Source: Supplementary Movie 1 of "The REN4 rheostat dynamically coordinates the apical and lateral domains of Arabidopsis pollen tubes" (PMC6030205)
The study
Pollen tubes are single plant cells that elongate at their tip. The authors germinate Arabidopsis pollen in vitro and use mutants, fluorescent fusion proteins, live confocal imaging and modelling to study REN4, a WD40-repeat protein, and its relation to the GTPase ROP1 in tip growth and cell polarity.

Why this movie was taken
It is part of the basic description of where REN4 is in the cell. One panel shows the tip region of one tube from the complementation line: the ren4-1 mutant carrying REN4-GFP under REN4's own promoter. No drug treatment is mentioned. The only marker is REN4-GFP, shown in pseudo-colour by intensity; no colour key is given, but the scale appears to run from dark blue (low) through green, yellow and red to white (high). The printed clock is min:sec, from 00:00 to 14:40 in the usable frames; the paper gives 90 images over 900 s, about 10 s apart. The file repeats images. Scale bar (white, vertical) 5 µm.

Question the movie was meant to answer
Where is REN4-GFP in the tip region of the tube, does its distribution change over time, and is any change related to how the tip grows?

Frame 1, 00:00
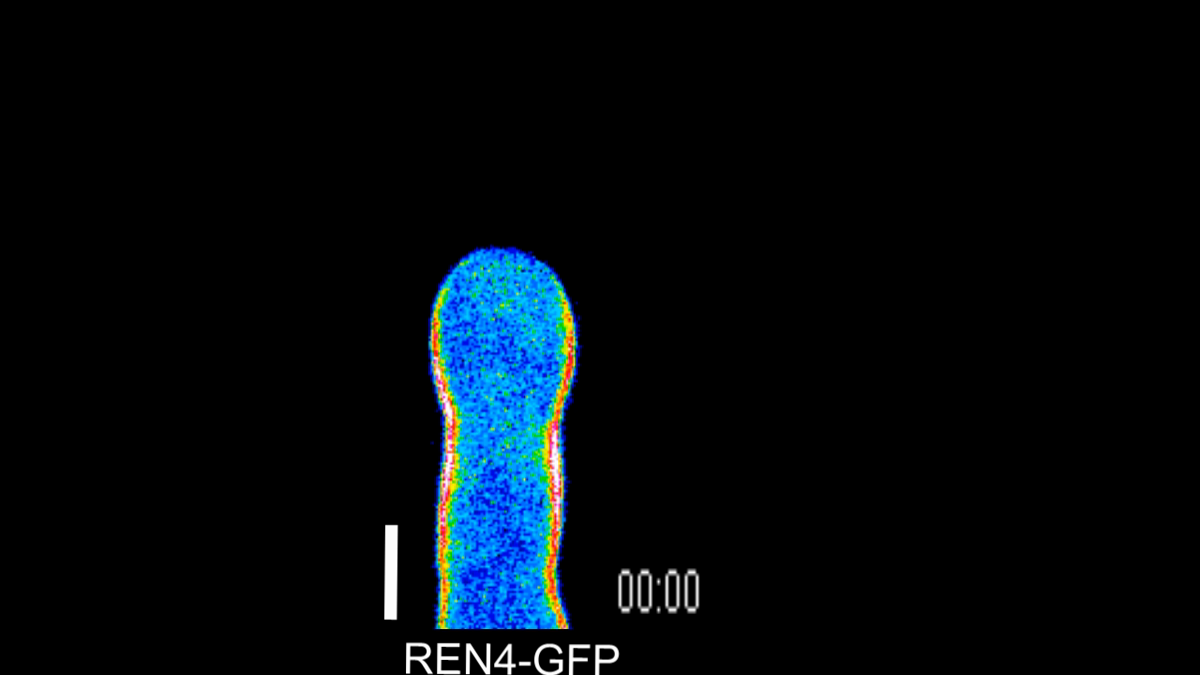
A pollen tube is a single cell that grows only at its dome. Turgor stretches the soft apical wall while secretory vesicles fuse there, adding membrane and pectin. In earlier work, active ROP1 at the apical plasma membrane directs this exocytosis through actin and calcium and also promotes its own activation, so the cell must confine ROP1 by inactivating it (for example through the RhoGAP REN1) or removing it from the membrane. Otherwise the active domain spreads and the tip swells. This movie asks where REN4 sits relative to that growth site, and whether it moves as growth changes. The fusion is expressed from REN4's own promoter in ren4-1, so it reports REN4 without an untagged wild-type copy competing.

At the start, REN4-GFP lines the cell edge along the flanks and shank, consistent with the plasma membrane, while the cytoplasm holds only a weak, grainy signal. The outermost dome, where secretion is expected, has no enriched rim; the rim begins a few micrometres back and peaks around the neck, roughly 10 µm behind the tip. The apex is wider than that neck, about 7.5 against 6 µm, so the cell probably expanded less evenly in the recent past. One frame cannot show whether it is elongating now.

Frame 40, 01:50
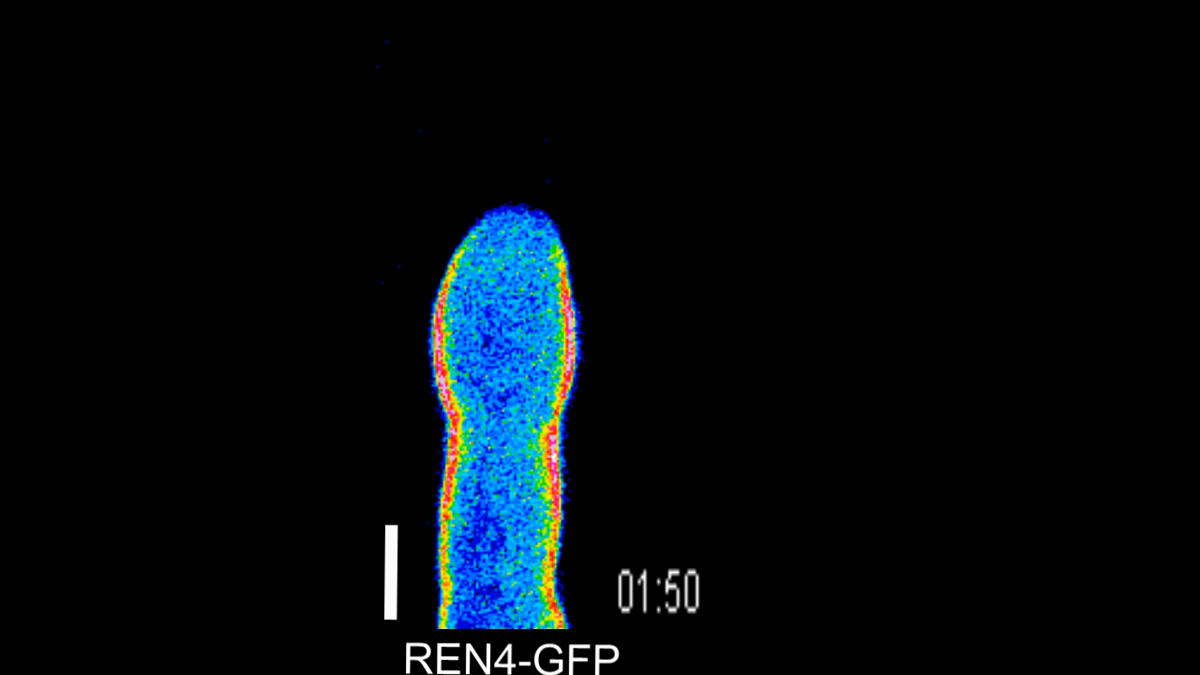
The tube is elongating, and growth speeds up as it narrows. The apex advances about 0.5 µm in the first 50 s, then nearly 2 µm in the next minute. The bulge and neck stay put while a narrower dome emerges off-centre from the old one, so expansion is confined to the apex and the wall behind probably no longer yields. Secretion and wall softening have probably become focused on a smaller, slightly displaced patch.

REN4 follows the growth site without entering it. The rim's front edge advances with the dome, leaving the foremost 2 µm or so unenriched. REN4 builds up on the bulge flanks, which were apical shoulders earlier, while the neck signal weakens modestly on both sides. Opposite changes in the two regions argue against bleaching alone. REN4 is therefore being redistributed, though recruitment from cytoplasm, vesicle delivery and lateral movement remain possible. A role in confining ROP1 would fit this flanking position, but ROP1 is not labelled here.

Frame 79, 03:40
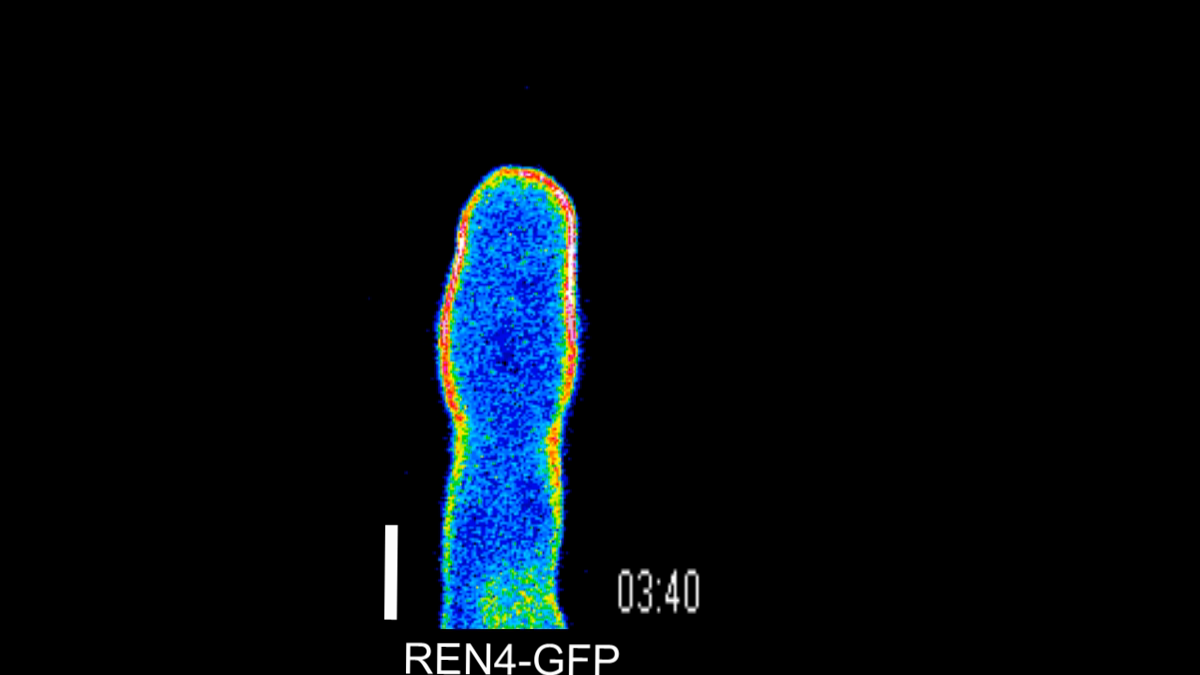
Growth has stalled, and REN4 now covers the apex it had been excluded from. The tube advances about 2 µm up to 03:00, fastest between 02:20 and 02:30 (about 3 µm/min), then slows over the last 30 s and stays put to 03:40. At 02:10 REN4-GFP still stops at the shoulders. It starts up one shoulder at 02:30, just as the fastest growth ends, reaches the apex by 02:40 to 02:50 and lines the whole dome by 03:00, strongest on that first side. "Without entering it" therefore holds only during active growth.

REN4 arrives before the complete stop, so it is not simply a late consequence of arrest. It could help end growth by acting on apical ROP1, or falling exocytosis could stop diluting and displacing it; order alone cannot decide.

REN4 sweeps over the dome from one side within about 30 s, continuous with the flank rim. That suggests lateral spread or recruitment that propagates along the membrane. The cytoplasm behind the apex dims clearly only after 03:30, once the dome is already covered, so it gives weak support for an internal pool as the main source. The neck membrane also dims further.

A grainy patch entering the shank by 03:40 may be REN4-bearing endomembranes or a nucleus.

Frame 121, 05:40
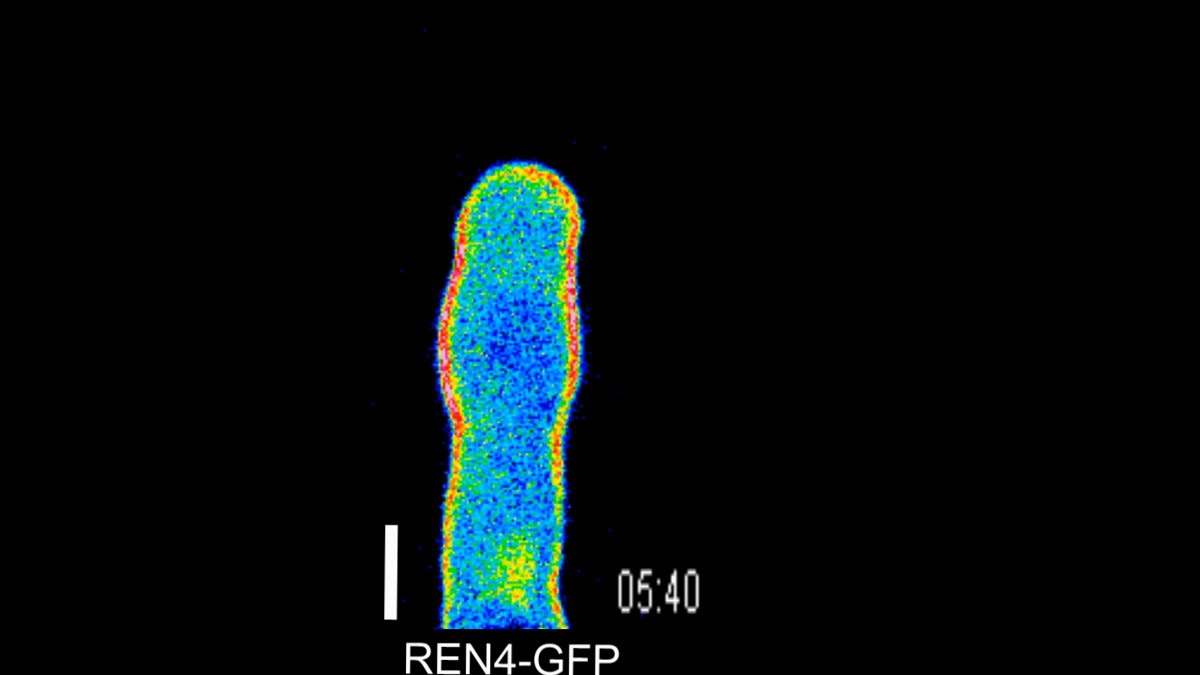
The tube remains nearly stalled. REN4 first strengthens on the apical membrane and then starts to leave it. The tip gains only about 0.3 µm in two minutes, and the dome becomes slightly broader and rounder, as if residual expansion were poorly focused. REN4-GFP dips slightly around 04:00, then rises to its highest apical level near 04:50, always stronger on the shoulder it covered first. From about 05:00 that shoulder loses roughly a third of its signal by 05:40, while the other, weaker shoulder fades only slightly. The dome is still fully lined.

The decline begins with no restart of growth, so REN4 clearance need not depend on rapid exocytosis displacing it. Endocytosis or detachment would fit. Grainy signal in the subapical cytoplasm rises from about 04:30, before the membrane signal falls, so it cannot simply be REN4 released from the dome. New supply may add to it, and because shank cytoplasm and membrane also brighten late, a slight focus shift could contribute.

The shank patch proves to be a compact body that moves forward until about 04:30, then retreats roughly 3 µm. Endomembranes remain possible, but a nucleus would also fit; a signal-poor space behind it, briefly visible, may be a vacuole.

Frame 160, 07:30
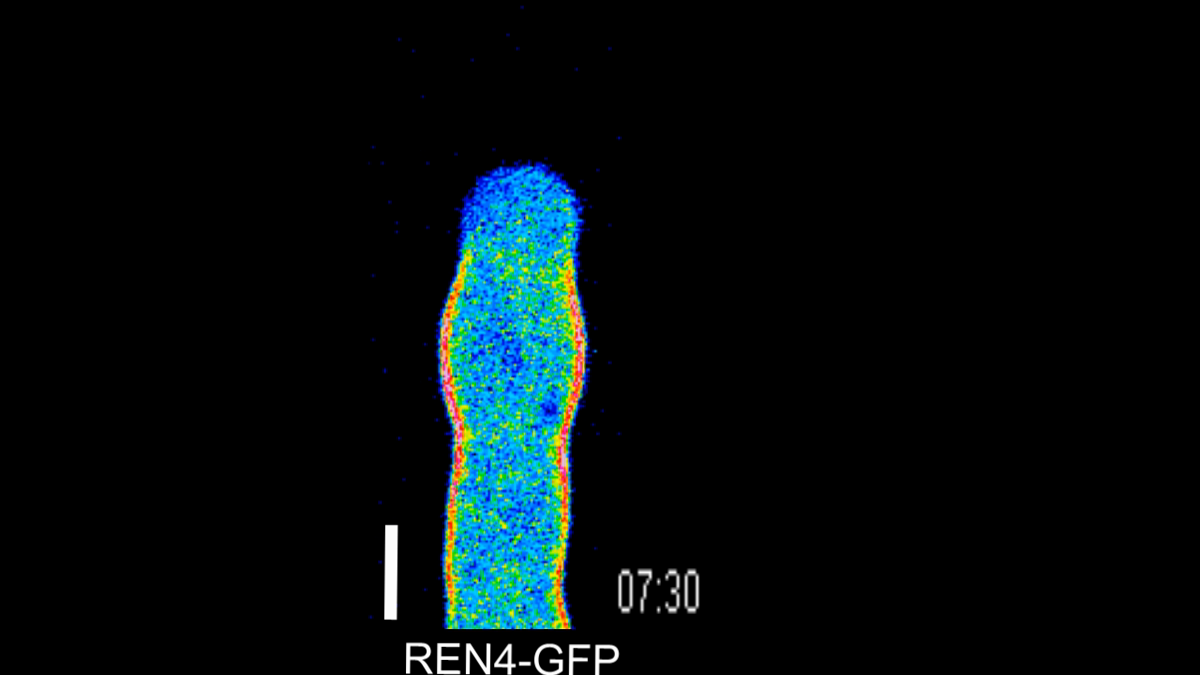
The tube clears REN4 from its apical membrane while stalled, then begins to elongate again in the last 20 to 30 s. One shoulder empties first. The rest of the dome then loses its enriched rim quickly, between 05:50 and 06:10, and by about 06:30 the rim begins 4 to 5 µm behind the tip and stays there. That zone is wider than the roughly 2 µm free of REN4 during earlier elongation. The tip holds still from 06:20 to 07:10, then gains about 0.3 µm by 07:30, so growth restarts some 40 s after clearance is complete.

The dome outline steps back about 0.4 µm between 05:50 and 06:00, as the neck and bulge rims brighten, so slight drift and refocusing probably occur then. They cannot explain the clearance, which starts earlier, continues afterward and spares the bulge. It also weakens the idea that expansion must push REN4 back, though exocytosis could rise before the wall yields. Endocytosis or detachment is more likely. Grainy signal persists behind the cleared dome, as expected if released REN4 joins an internal pool, but lateral movement rearward remains possible.

Losing REN4 may make the apex able to grow again; what active ROP1 does is not reported here. The compact shank body retreats out of view by 06:50.

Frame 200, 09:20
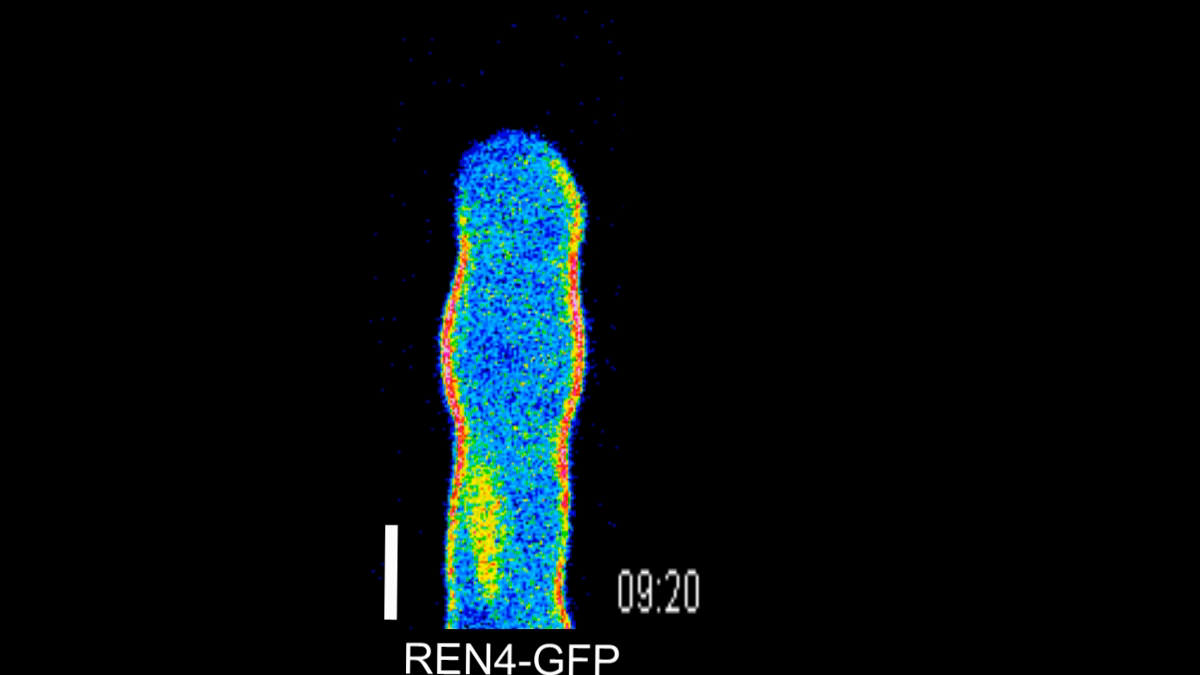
The tube, already restarting from an apex cleared of REN4, elongates steadily while REN4 begins returning to one side. The tip advances almost 2 µm, at about 1 µm/min to 08:10, slower (about 0.6 µm/min) to 08:50, then above 1 µm/min by the end. Sustained growth thus follows the clearance, which fits REN4 loss permitting restart but does not prove it.

From about 08:10, REN4-GFP clearly occupies one shoulder and strengthens there, reaching within 2 µm of the tip by 09:20, while the opposite rim still starts about 5 µm back. Its first appearance coincides with the slower stretch, so a brief fall in exocytosis could have helped trigger it; but it keeps strengthening as the tip speeds up again, so continued low secretion over the whole apex is a poor explanation. Grainy signal behind the dome fades as the shoulder brightens, which fits recruitment from an internal pool. REN4 may be starting to narrow the growth domain from that side; no clear turn is visible yet.

A REN4-GFP-bright body, now elongated, re-enters the shank and moves about 6 µm forward in the last minute, probably carried along the cytoskeleton; its identity remains unresolved.

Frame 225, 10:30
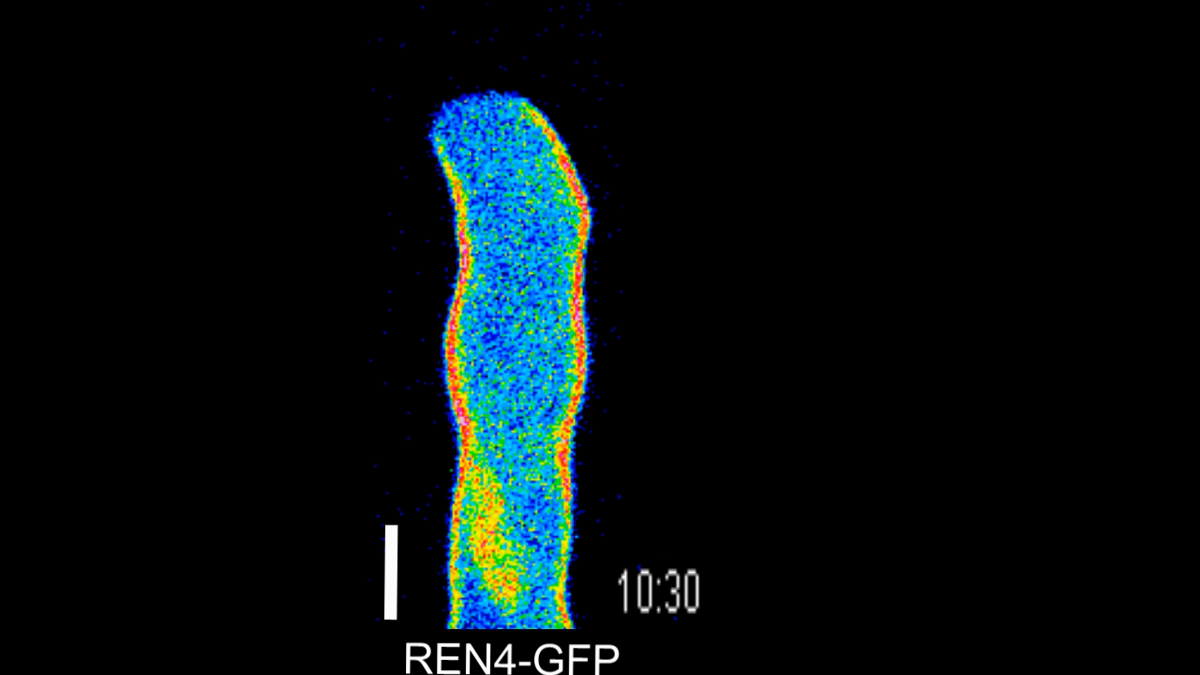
The tube turns while elongating fast, swinging its growth site away from the shoulder where REN4 returned first. The tip advances about 2 µm in 70 s, and between 09:50 and 10:10 the opposite, REN4-poor side of the dome pushes outward, giving a lopsided apex. This makes visible the turn anticipated at 09:20. REN4 asymmetry appeared well over a minute earlier, so REN4 may have cleared active ROP1 from that shoulder and biased secretion to the other side; equally, an unseen shift in secretion could have set both patterns.

The REN4-rich shoulder changes little until 09:50, then its rim strengthens and reaches within about 1 µm of the tip by 10:30. On the other flank, REN4 also follows the dome, cutting the unenriched stretch from nearly 5 to about 3 µm. REN4 is thus closing in from both sides during rapid growth, so its return does not wait for slowing.

The shank body brightens but has stopped advancing.

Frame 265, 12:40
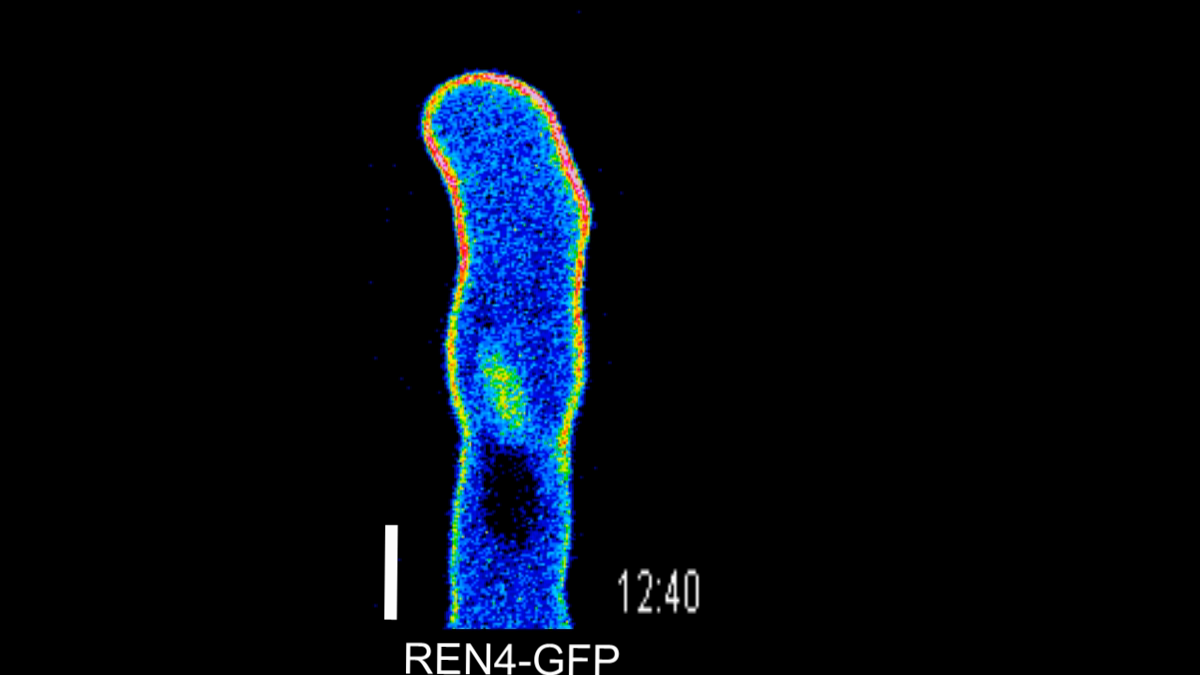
The tube has stalled again, and REN4 has closed over the whole apex, repeating the 02:10 to 03:40 sequence. The tip makes its fastest advance of the movie between 10:30 and 10:40 (about 3.5 µm/min), gains about 0.9 µm by 10:50, barely moves afterward and stops by about 11:00. REN4-GFP is already entering the dome at 10:40, at the end of that fast step, and lines it entirely by 10:50, weakest on the last-covered side. It strengthens as growth ends but stays uneven, brighter on the first-covered shoulder. REN4's arrival thus slightly precedes the slowing, within the 10 s sampling, so it may help end elongation. It then stays for over 90 s.

Apical cytoplasm dims as the dome brightens, as an internal pool would predict, but shank cytoplasm and bulge and shank membranes also dim, so lateral transfer, bleaching or focus may contribute.

The shank body advances about 12 µm by 12:00, then retreats roughly 5 µm, with a signal-poor body keeping behind it both ways. They are probably the vegetative nucleus and sperm cells, travelling as a male germ unit: in other Arabidopsis tubes the nucleus usually leads (PMC8062503) and the sperm cells move back and forth (PMC7921805). A vacuole remains possible.

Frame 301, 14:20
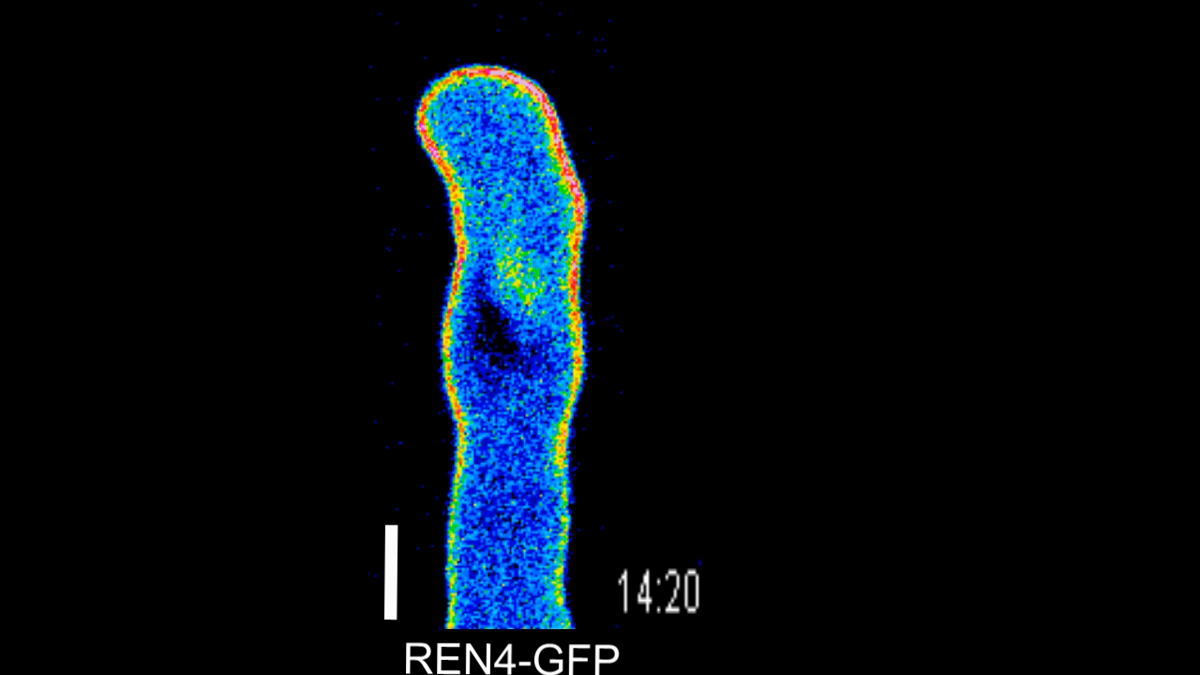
The tube remains arrested with REN4 held over the whole apical membrane, so the second arrest is outlasting the first REN4 cycle. The tip shifts only about 0.3 µm in 100 s, partly because the tube itself drifts, and REN4-GFP lines the dome throughout. After the first full coverage at 03:00, REN4 was fading by about 05:10 and had left the dome by about 06:10; now, 3.5 min after coverage at 10:50, the dome signal has not fallen. Two cycles are few, but clearance probably waits for a cellular signal and does not run on a fixed timer. Coverage and arrest persist together, which fits REN4 holding growth down but does not prove it; active ROP1 is not reported here.

Grainy signal rises in the subapical cytoplasm, mainly by 14:00 to 14:20, without a matching loss at the dome. This may be early internalisation or new supply; shank membranes brighten too, so a focus shift could contribute.

The bright shank body pauses until about 13:10, then advances about 6 µm; the signal-poor body follows, closing the gap. Internal transport thus continues while tip growth is stopped.

